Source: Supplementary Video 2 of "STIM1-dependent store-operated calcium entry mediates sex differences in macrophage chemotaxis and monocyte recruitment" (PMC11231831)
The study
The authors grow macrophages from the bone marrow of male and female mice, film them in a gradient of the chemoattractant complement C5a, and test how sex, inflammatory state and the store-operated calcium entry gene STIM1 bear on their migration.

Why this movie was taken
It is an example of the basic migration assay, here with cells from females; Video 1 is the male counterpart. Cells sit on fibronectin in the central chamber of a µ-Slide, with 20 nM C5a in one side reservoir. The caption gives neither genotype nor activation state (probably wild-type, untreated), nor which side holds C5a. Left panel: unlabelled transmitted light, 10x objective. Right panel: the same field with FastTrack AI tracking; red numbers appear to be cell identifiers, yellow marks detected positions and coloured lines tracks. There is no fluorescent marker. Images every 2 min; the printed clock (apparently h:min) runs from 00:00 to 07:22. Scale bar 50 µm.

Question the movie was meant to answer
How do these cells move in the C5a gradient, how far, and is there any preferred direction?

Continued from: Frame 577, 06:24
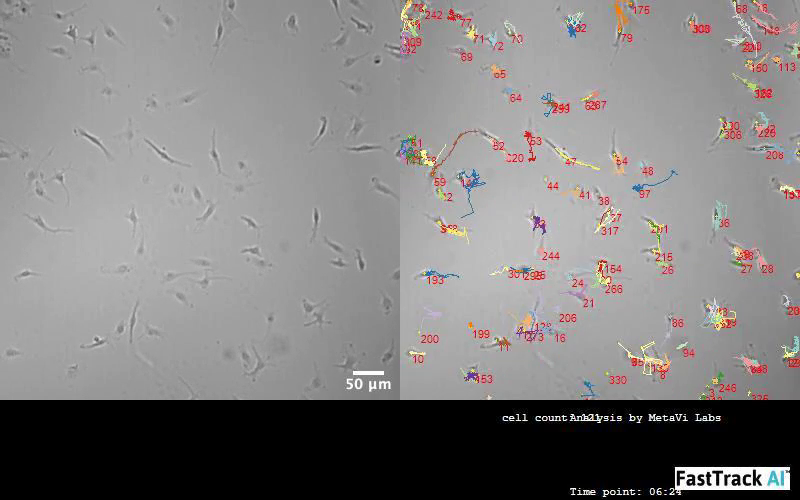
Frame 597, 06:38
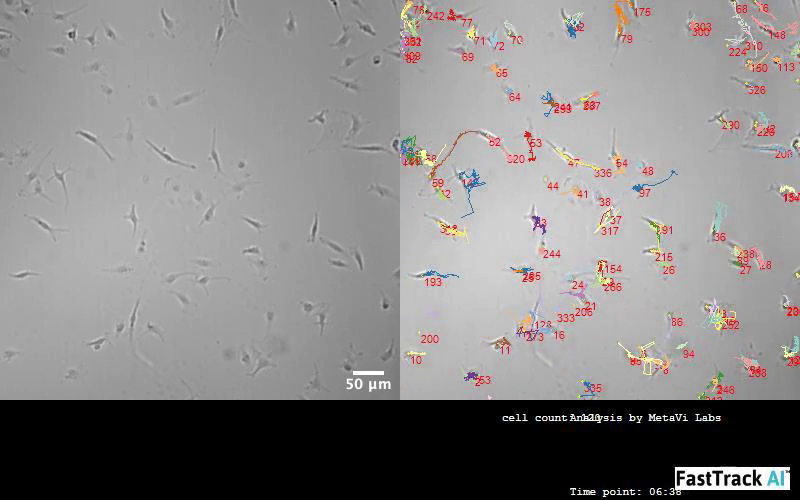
Cell 306, formerly 225, remodels most clearly, trading its single long axis for several protrusions. Its short crescent first draws into one compact end, and by 06:38 it has respread into a branched cell centred roughly 15–20 µm away. Myosin-driven contraction with adhesion release probably shortened it, then Rac-driven actin assembly resumed at several sites. Because the body collapsed toward one end rather than following a stable front, this looks like repolarisation, not a sustained run.

Spindle 208 lengthens again by roughly 10–15 µm, mainly through outward extension, so the retraction seen at 06:22 was temporary.

The sisters 291 and 215 stay attached and separate, while 193 and 54 show no clear advance. Spindle 47 regains a second identifier, now 336, without another body arriving, again suggesting one cell detected twice. Cell 306's shift runs crosswise to the favoured heading, so support for C5a guidance is unchanged.

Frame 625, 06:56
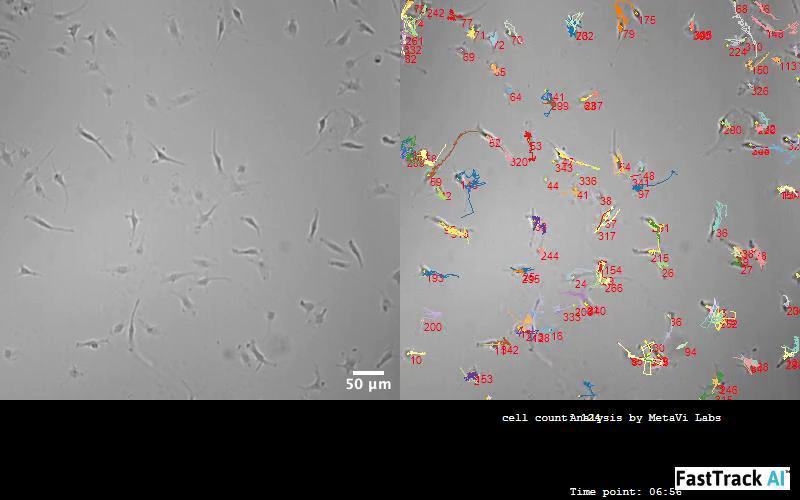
Spindle 47 breaks its long-held single axis: between about 06:42 and 06:50 its far end draws in, the body thickens and a side arm appears. By 06:56 it is a three-armed cell, roughly 25 µm shorter. Rear adhesions probably released under myosin II tension while Rac-driven protrusion opened a new side. Its thickest part now lies nearer the favoured side, but much of that shift could come from retraction rather than a run.

Cell 193 fails at the opposite end. Its leading process, stretched toward the favoured side at 06:38, withdraws by nearly 20 µm while the short tail stays where it was, leaving a compact wedge. So a front can collapse with the rear still attached, the reverse of the delayed tail retraction seen in crawlers. Cell 0, still joined to the dark round body 11, draws out into a longer spindle beside it, and the body shifts a few micrometres with the macrophage. Tethering, or an early step toward taking up a dead cell, could explain the pairing; engulfment is not visible. Daughter 215 draws out beside 26 without clear travel.

Spindle 208 contracts to half its length, and the second body now near it is a compact cell that crawled in from the field edge, not a product of division. Label 336 has left spindle 47 for a spot near 41 that its body never visited, a detection jump. Support for C5a guidance is essentially unchanged.

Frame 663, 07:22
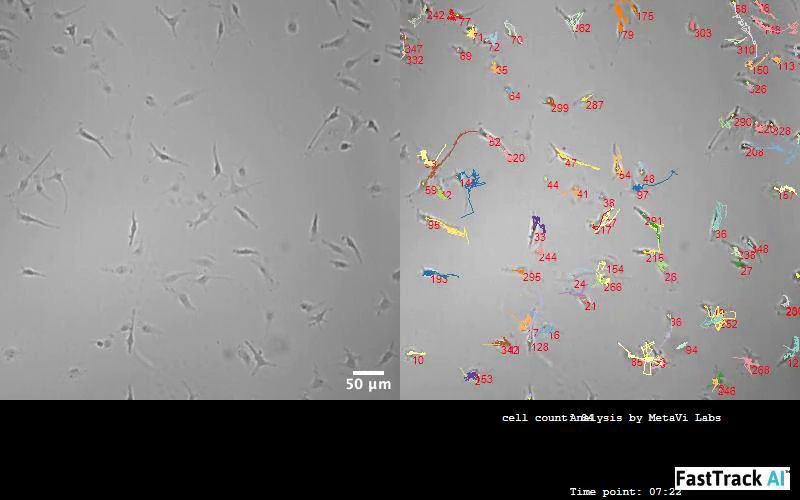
The macrophages finish as they have behaved for hours, with short repolarisations and a few runs. Daughter 291 straightens into a spindle and moves about 17 µm toward the favoured side, with 215 drifting roughly 10 µm the same way, so each sister probably now has its own Rac-driven front. Cell 26, compact and immobile all movie, spreads into a thin spindle in the last ten minutes, so staying put was not permanent inability to polarise. Cell 59 sets off again, advancing about 17 µm from a long tail. Spindle 95 advances only about 10 µm but pulls in more of its rear, consistent with myosin-driven retraction. Cell 47 draws out again, so its three-armed state was temporary; cells 97 and 85 instead end as branched stars.

Cell 290 advances roughly 20 µm with a long process trailing, largely against the favoured heading. The cell that recently entered from the field edge crawls about 35–40 µm, partly along that heading. Cell 208 has become compact. Mitotic rounding is possible, but no furrow appears and simple contraction fits too. Cell 0 rounds up against body 11 without engulfing it.

The tracker's count falls steeply while attached bodies remain, so this is not death. Over the whole movie, runs were often interrupted, yet most cells that travelled ended displaced toward the same side. Migration was therefore directional; without the C5a side or a no-gradient control, calling it chemotaxis to C5a remains an inference.

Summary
Female mouse macrophages adhere to fibronectin in a C5a gradient. From other work, C5aR1 signalling through PI3K and Rac drives actin protrusion at the front, while RhoA and myosin II retract the rear. The movie shows only the resulting shape and travel.

At 00:00 the cells were spindles, compact cells or branched cells without common alignment. By 00:56 some crawled, trailing tails that were slow to release. Most runs went at about 0.4–1.5 µm/min. Cell 0 kept one heading until about 03:32, and the spindle later labelled 214 covered roughly 130 µm net by 02:32, briefly reaching 2 µm/min. Others, such as 26, stayed put. Several travellers later stalled or branched, and from 04:28 reshaping exceeded sustained migration. Cell 0 turned back, met a motionless round body (11) by about 04:28 and stayed joined to it. Cell 47 became three-armed by 06:56 and drew out again by 07:22.

Cell 35/215 rocked over an anchored tail, formed a T, rounded by about 04:56 and divided from 05:10 to 05:18. Its daughters were spread and apart by 06:14 and shifting by 07:22. Many cells ended near earlier positions.

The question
Largely answered for movement, partly for cause. The cells crawl intermittently, usually 20–70 µm per run, then pause, branch or turn. Of roughly 58 followed, about 25 ended more than 20 µm away; the median was under 20 µm. Cell 0 went farthest, about 180 µm net by 03:32, followed by 59 and 214 (about 120–130 µm) and 193 (about 95 µm, under its earlier label 23 as well).

Direction was not random: 21 of those 25 travellers ended toward one side of the chamber and two the other way, while debris on the substrate stayed fixed, so this is not stage drift. Eleven of 12 comparable travellers in the male movie (Video 1) went to the same side of the field. Exceptions, such as 145 early and 290 late, show that single cells ignore the cue for a time. Chemotaxis is the likeliest cause. In mouse macrophages, blocking C5aR1 halved mean directionality while speed fell only slightly (PMC13061319). The C5a side is unknown and there is no no-gradient control, so flow or another graded cue is not excluded. Identity jumps make the tracker's path lengths and counts unreliable. Sex, STIM1 and calcium effects cannot be judged here; in peritoneal macrophages, losing STIM1 left C5a chemotaxis intact (PMC4578517).

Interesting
1. Cell 215 divided along its old tail axis (05:10–05:18), and the daughters separated along it. In HeLa cells, retraction during rounding guides the spindle (PMC4910015); residual adhesions may do so here. The division is clear; the cause is a guess from one cell. Cell 225 rounded and respread without dividing, so rounding alone is not mitosis. Testing: image DNA, microtubules and retraction fibres on micropatterned fibronectin.

2. Tail anchorage may limit migration. The far end of cell 35's tail held from the start to about 04:28 while its body swung from side to side, without net escape. Tethering is well supported, but its molecular basis is unseen. Testing: label paxillin, sever tails by laser and vary fibronectin density or myosin activity.

3. Polarity is unstable, although travel is biased: 22 and 214 became multi-armed after runs, 193 withdrew a front with its rear still attached (06:38–06:56), and 26 polarised only in the last minutes. Competing Rac fronts, or fluctuating C5a or calcium signals, could cause this. Switching is clear in several cells; its cause is speculative. Testing: image Rac and calcium reporters in uniform versus graded C5a, with and without STIM1, in both sexes.

4. Cell 0 left its long course and held a round, probably dead body for almost three hours without visible engulfment (04:28–07:22). Contact may compete with chemotaxis; one case, so a guess. Testing: add labelled dead cells to the gradient.

